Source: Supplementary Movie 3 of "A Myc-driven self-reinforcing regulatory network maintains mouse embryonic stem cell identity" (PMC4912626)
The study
The authors use mouse embryonic stem cells (R1 line) carrying MycER, a Myc fusion protein switched on by the drug OHT. They compare cells grown with the growth factor LIF, with OHT instead of LIF, or with neither after a period in OHT.

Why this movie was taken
It is the LIF-grown condition in a set of live recordings used for single-cell tracking. Cells express a fluorescent histone H2B that marks nuclei and chromosomes (mCherry in the caption, eGFP in the methods). It is a single greyscale panel, with no printed clock or scale bar. The methods give a 20x objective, one image every 20 min and 48 h of filming at 37 °C; the file has 125 frames, so its exact time span is unsure.

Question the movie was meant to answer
How do individual cells grown in LIF behave over time, including division, death and colony growth, for comparison with the other conditions?

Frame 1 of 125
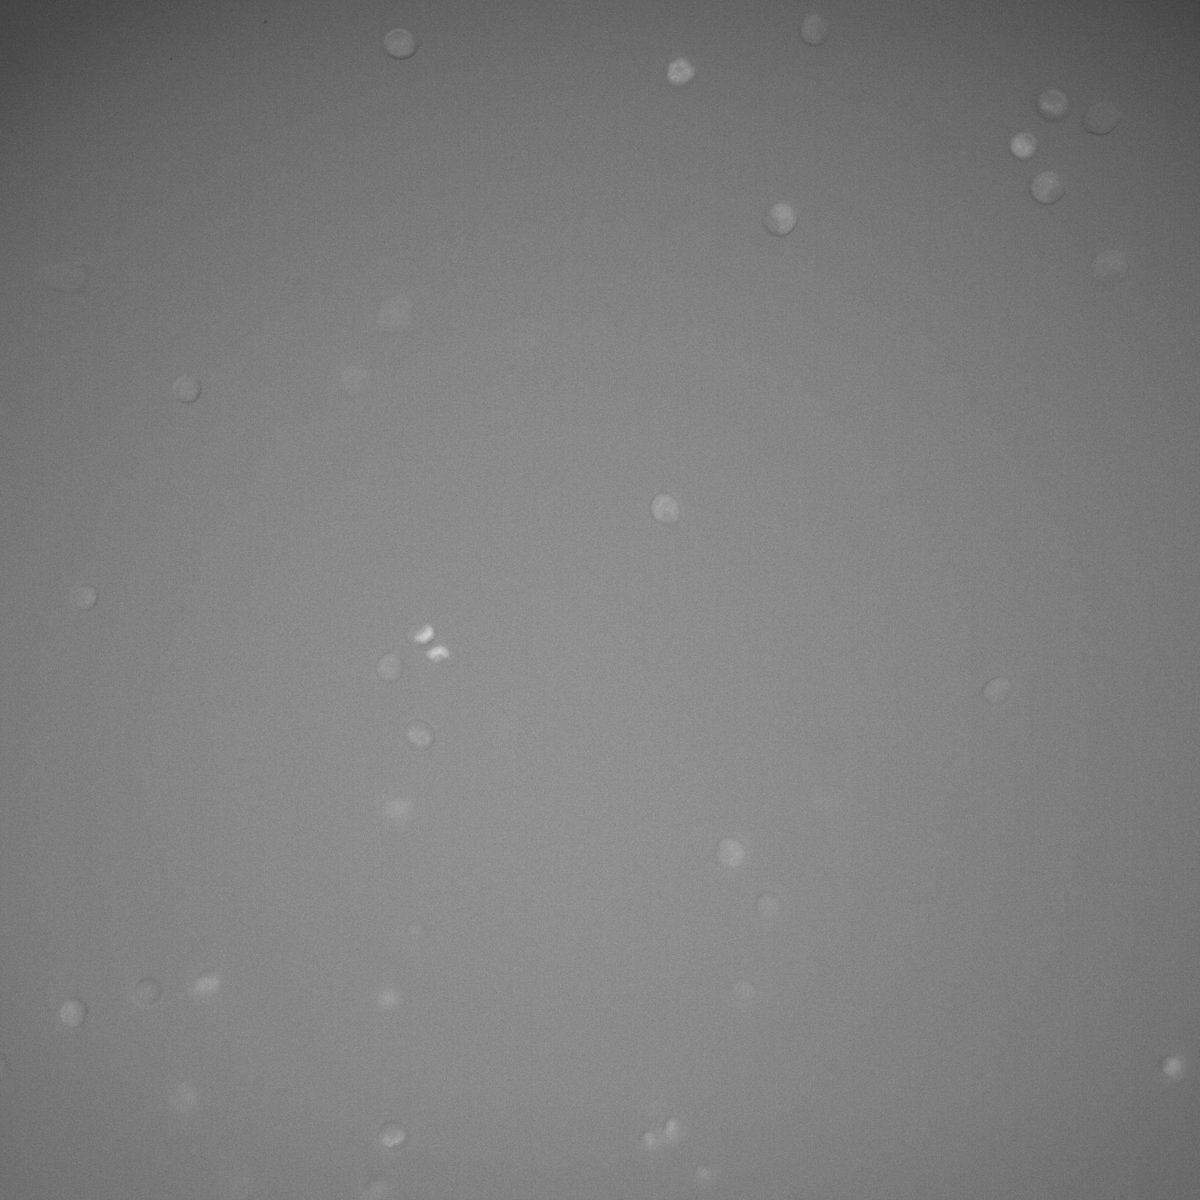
These are mouse embryonic stem cells, which can self-renew or leave pluripotency depending on the signals they receive. LIF is known to act through its receptor and gp130 to activate STAT3, which supports the pluripotency network and, among other targets, Myc. In other work, ES cells in LIF cycle quickly, with a short G1, and their daughters stay together in compact, E-cadherin-bound colonies. Here LIF is the reference condition: tracking each cell's divisions, deaths and descendants gives the baseline against which MycER activation by OHT, or its withdrawal, can be judged. H2B is built into nucleosomes, so its signal follows the chromatin, spread through the nucleus in interphase and concentrated when chromosomes condense.

The population is at low density and has not formed colonies: about three dozen cells lie mostly alone, rounded and without visible spreading, probably because they were plated recently. Several are blurred, so they may sit at different heights or be loosely attached. Most carry dim, diffuse H2B, as expected in interphase, though expression level and focus also affect brightness. At least one cell is already dividing: two compact, bright chromatin masses face each other as short plates, one curved, which fits late anaphase or telophase. A blurred pair near the lower edge could be new daughters or a fragmenting nucleus; one frame cannot decide.

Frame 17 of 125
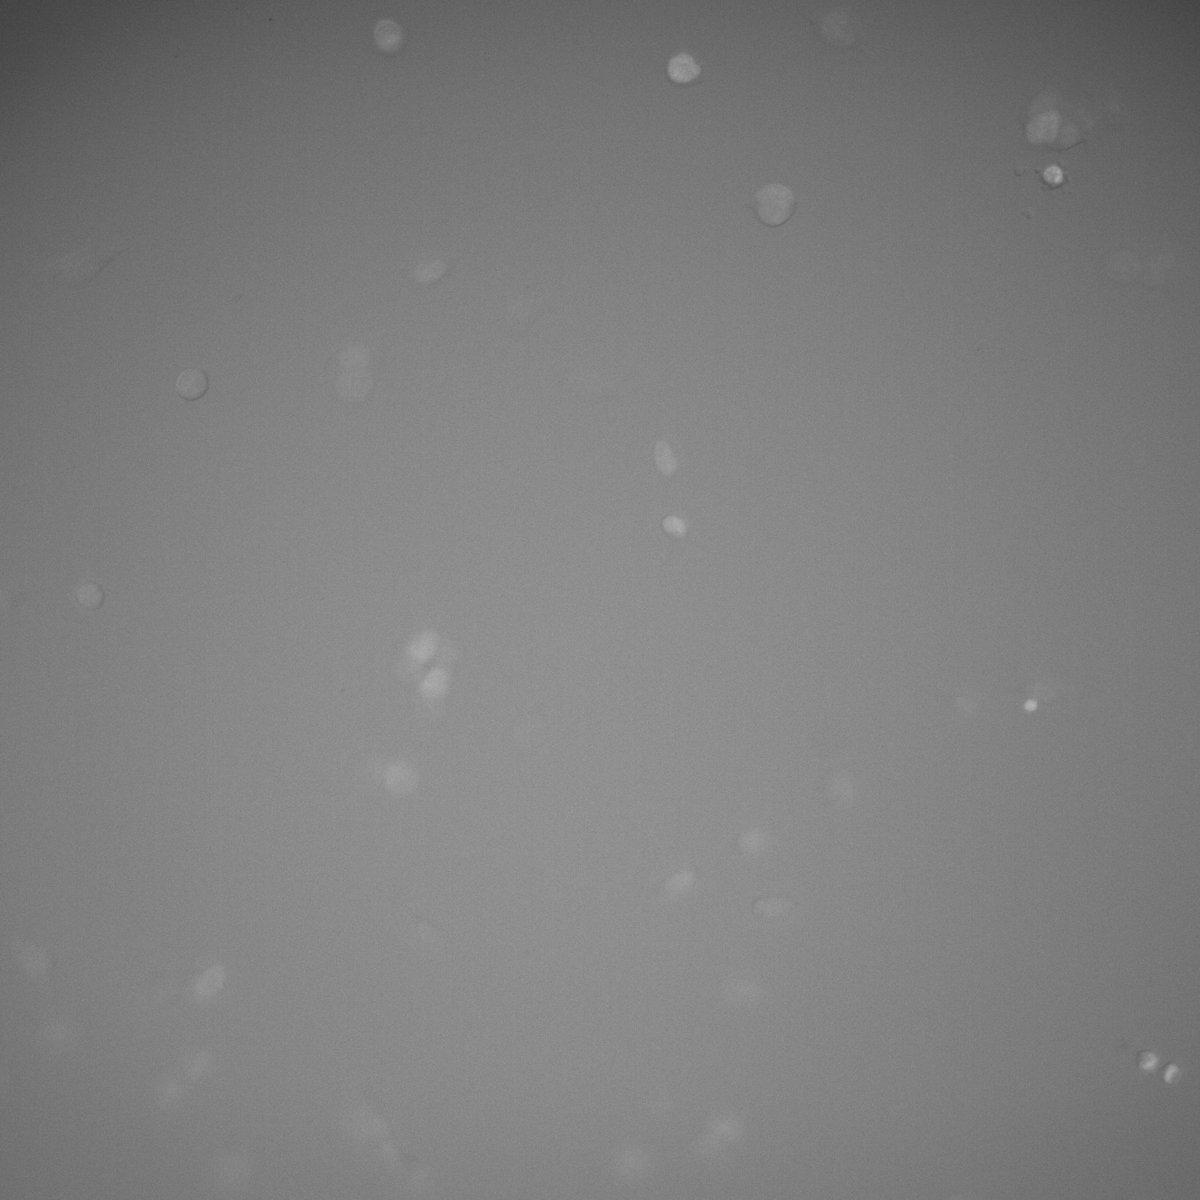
The culture is now attaching and cycling: over roughly five hours at the stated 20-minute interval, several cells divide and others flatten. The pair in anaphase or telophase at the start has decondensed its chromatin into two larger nuclei that remain side by side. The dimmer cell lying next to them also divides, with a chromatin plate at frames 7-8, and its daughters settle against the pair, so this colony starts with at least two founders. The central cell's nucleus lengthened before two parallel chromatin plates separated at frame 14; three frames later its daughters are back in interphase, but clearly apart. Below it, another cell had divided by frame 4. A bright, compact pair at the far right edge has just separated from a metaphase plate.

Many nuclei blur as they broaden, while the sharpest cells stay round. I would therefore revise the first note: blur probably often marks spread cells below the focal plane, not loose attachment.

Not every cell thrives. At upper right, a round cell blebs at frame 13 and within an hour has shrunk to a dense nucleus ringed by fragments, a clear apoptotic sequence, perhaps from plating stress. The intense dot on the right has another origin: the cell there divided normally at frames 11-12, and the dot appeared beside its two daughters only at frame 13, so it is probably a condensed dead cell that drifted in.

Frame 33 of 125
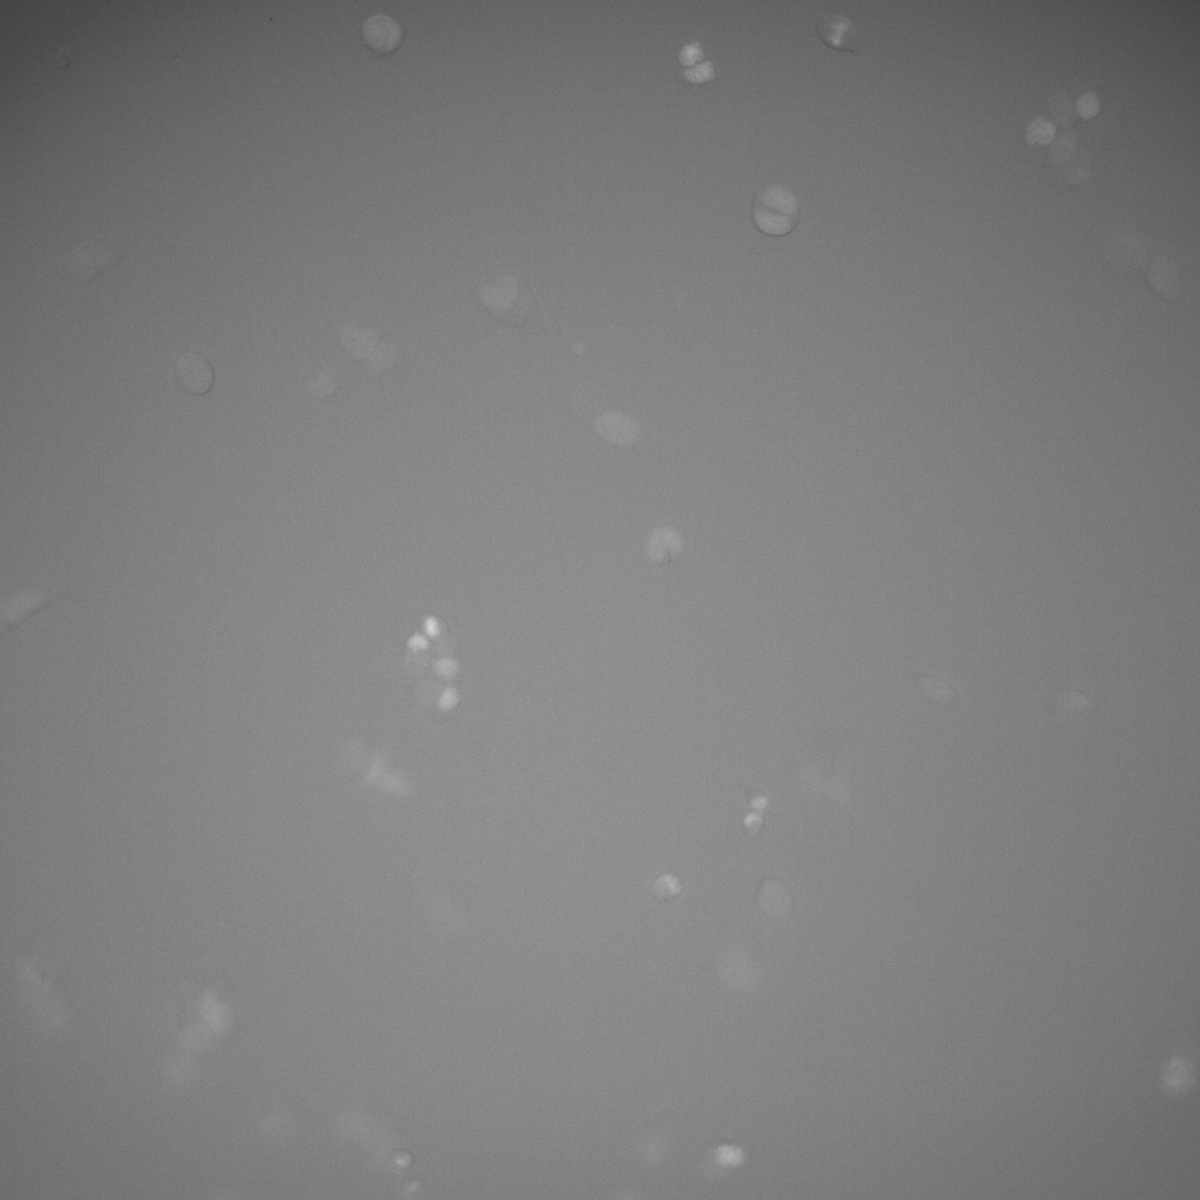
The culture is now in repeated proliferation: over about five hours, many cells pass through mitosis. The bright two-nucleus group left of centre still held two interphase nuclei at frame 30; both had condensed chromosomes at frame 31, one separated its chromatids at frame 32 and the other at frame 33. If they are the daughters born at the start, their cycle took a little over ten hours, compatible with the short G1 known for ES cells. Dividing within one 20-minute interval of each other is the near-synchrony expected of sisters, which in other work on ES cells divide more alike than unrelated cells [PMC5833898]. They stay together with the dimmer neighbours, which remain in interphase, so a small mixed colony is forming.

The cell just below formed a metaphase plate at frame 24 and had two nuclei by frame 26. At lower left, a metaphase-like plate at frame 28 had separated by frame 30. Fresh pairs also appear upper and lower right. The central sisters' nuclei enlarge, probably growing through interphase, without rejoining.

The round cell at the top divided near frame 19, and the one at upper left formed a plate at frame 25 and two bodies at frame 26. In each case the daughters press together again under one smooth outline, which looks like early compaction.

The dying upper-right cell has faded, and so has the right-hand dot, while the two daughters beside that dot remain.

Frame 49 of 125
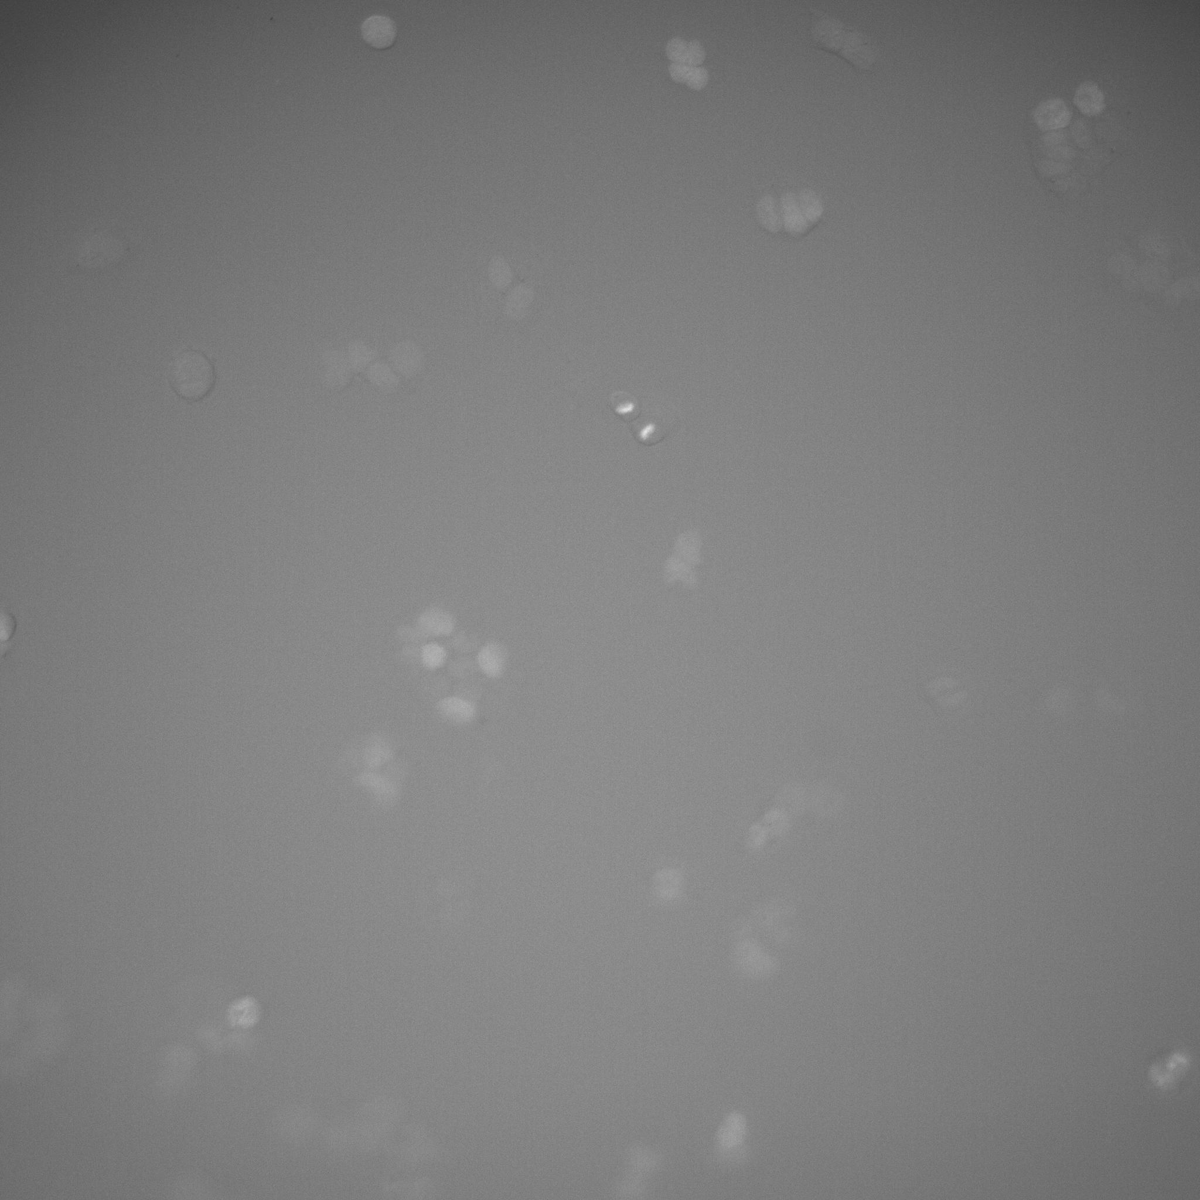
The culture is now expanding through a second round of division, with siblings running on slightly different clocks. Of the two central cells, the lower condensed its chromatin at frame 41 and was a pair by frame 43. The upper has only now reached anaphase or telophase, shown by two bright, facing plates. If they are the sisters born at frame 14, their cycles took about 9.5 and 12 hours, a spread that may reflect differences in G1 length.

Mitosis itself is fast: left of them, a metaphase plate at frame 44 became two nuclei by frame 46 and was decondensed by frame 49.

In the bright colony, dimmer neighbours divide at frames 41 and 44 while the four bright nuclei enlarge in interphase. These neighbours probably descend from the dim founder that divided beside the bright pair near frame 8, about 11-12 hours earlier, so each lineage keeps its own timing inside one colony. The cells spread outward but stay together.

The two round bodies, top and upper left, have swollen without another mitosis. Each holds the two daughters of an earlier division under one smooth outline, so they are tightly compacted pairs rather than undivided cells. No clear new death is visible.

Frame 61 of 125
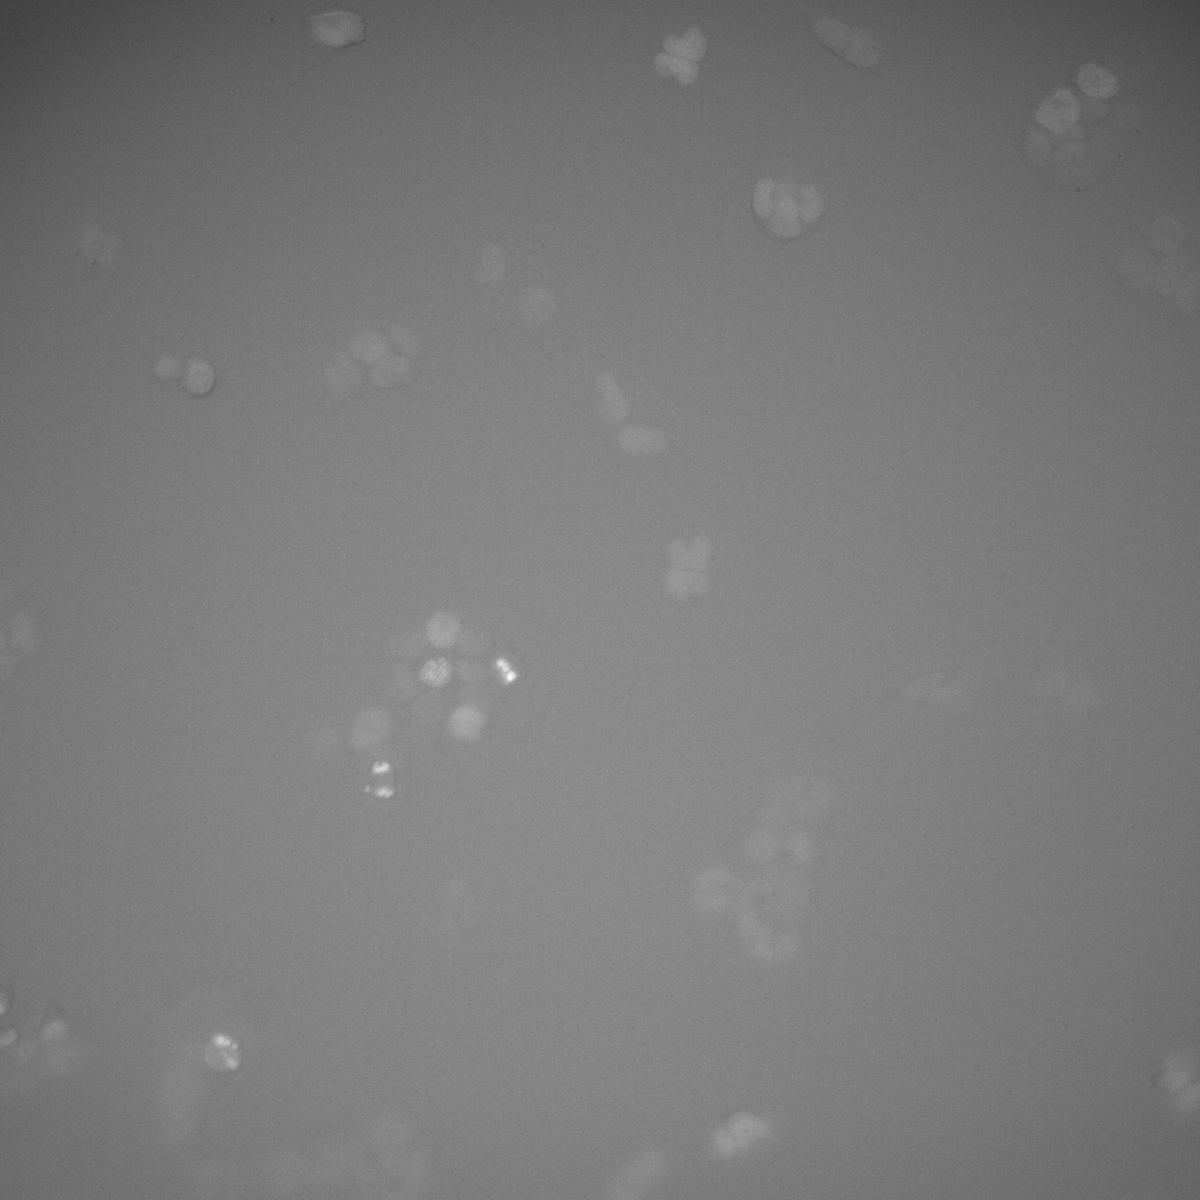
The colony left of centre is entering its next round of mitosis. Of its four bright nuclei, probably born at frames 32-33, one is now a compact metaphase figure and another has coarsely clumped chromatin that fits prophase, while two remain in interphase. Chromosomes therefore condense about 10 hours after the previous condensation. Just below, a cell probably born at frame 26 formed a plate at frame 60 and is in anaphase after nearly 12 hours; a bright speck beside its lower chromatin mass could be a lagging chromosome, too small to prove.

Division continues elsewhere: at far left, a flat cell rounds up, holds a plate at frames 56-57 and is two cells at frame 58. The round two-cell body at upper left shows condensed chromatin at frame 60 and gives off a separate cell at frame 61, about 11-12 hours after its first division. The round body at the top loosens into several pieces near frame 56 and is now a larger lobed clump, probably also after mitosis.

At lower left, one nucleus turned coarse and the cell rounded at frames 49-50, then its chromatin collapsed at frame 51 into smooth, dense balls that persist for over three hours inside a rounded cell. Dense globules lasting far longer than these mitoses fit apoptosis.

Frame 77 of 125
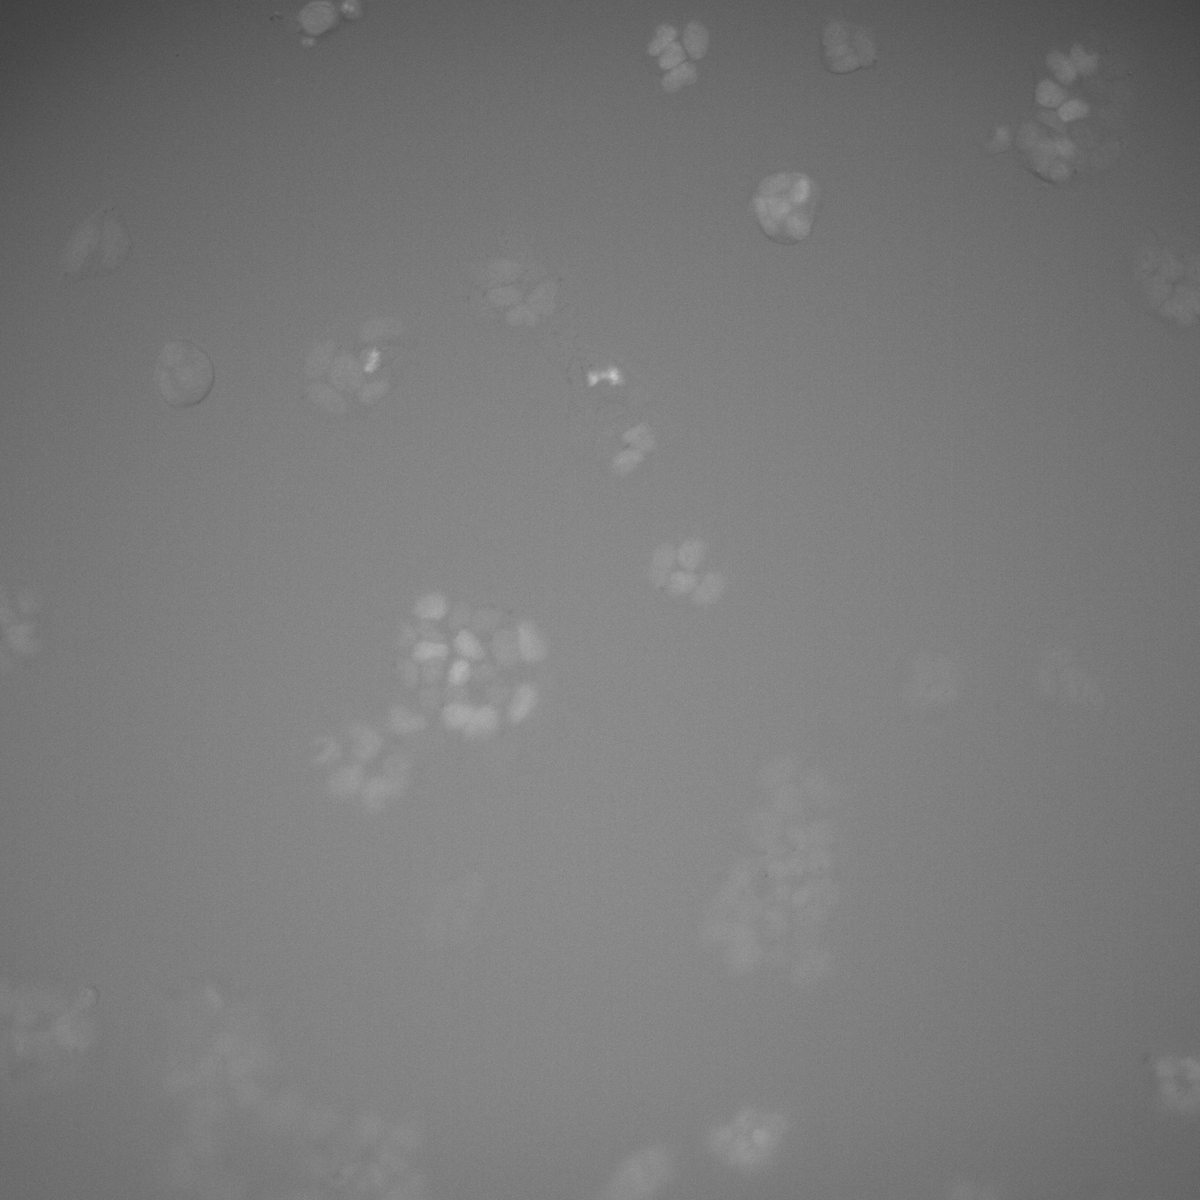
Mitosis is now sweeping through nearly every colony, and close relatives still keep similar time. The first of the main colony's four bright nuclei separated its chromatids at frame 63 and the other three at frame 64, so even the two that looked interphase at frame 61 were probably in late G2. Their eight daughters then decondense and broaden in interphase. Two generations of near-synchrony suggest that related cells inherit similar growth and cell-cycle states, as reported for sister and cousin ES cells in other work [PMC9417417].

The central lineages are cycling somewhat faster. If tracked correctly, the pair born near frame 43 divided at frames 67 and 72; of the pair born at frame 49, one divided at frame 76 and the other has condensed chromosomes but has not yet separated them. That gives roughly 8-10 hours against 9.5-12 before. Perhaps they have recovered from plating.

Several colonies now have smooth, rounded outlines, probably from cadherin-based compaction. At lower left, the dying cell kept its dense chromatin balls inside a rounded body to about frame 72 and faded by frame 76, completing an apoptosis, while neighbours around it formed plates and separated normally at frames 68-71. Small bright fragments beside the round clump at the top, from about frame 69, suggest another death.

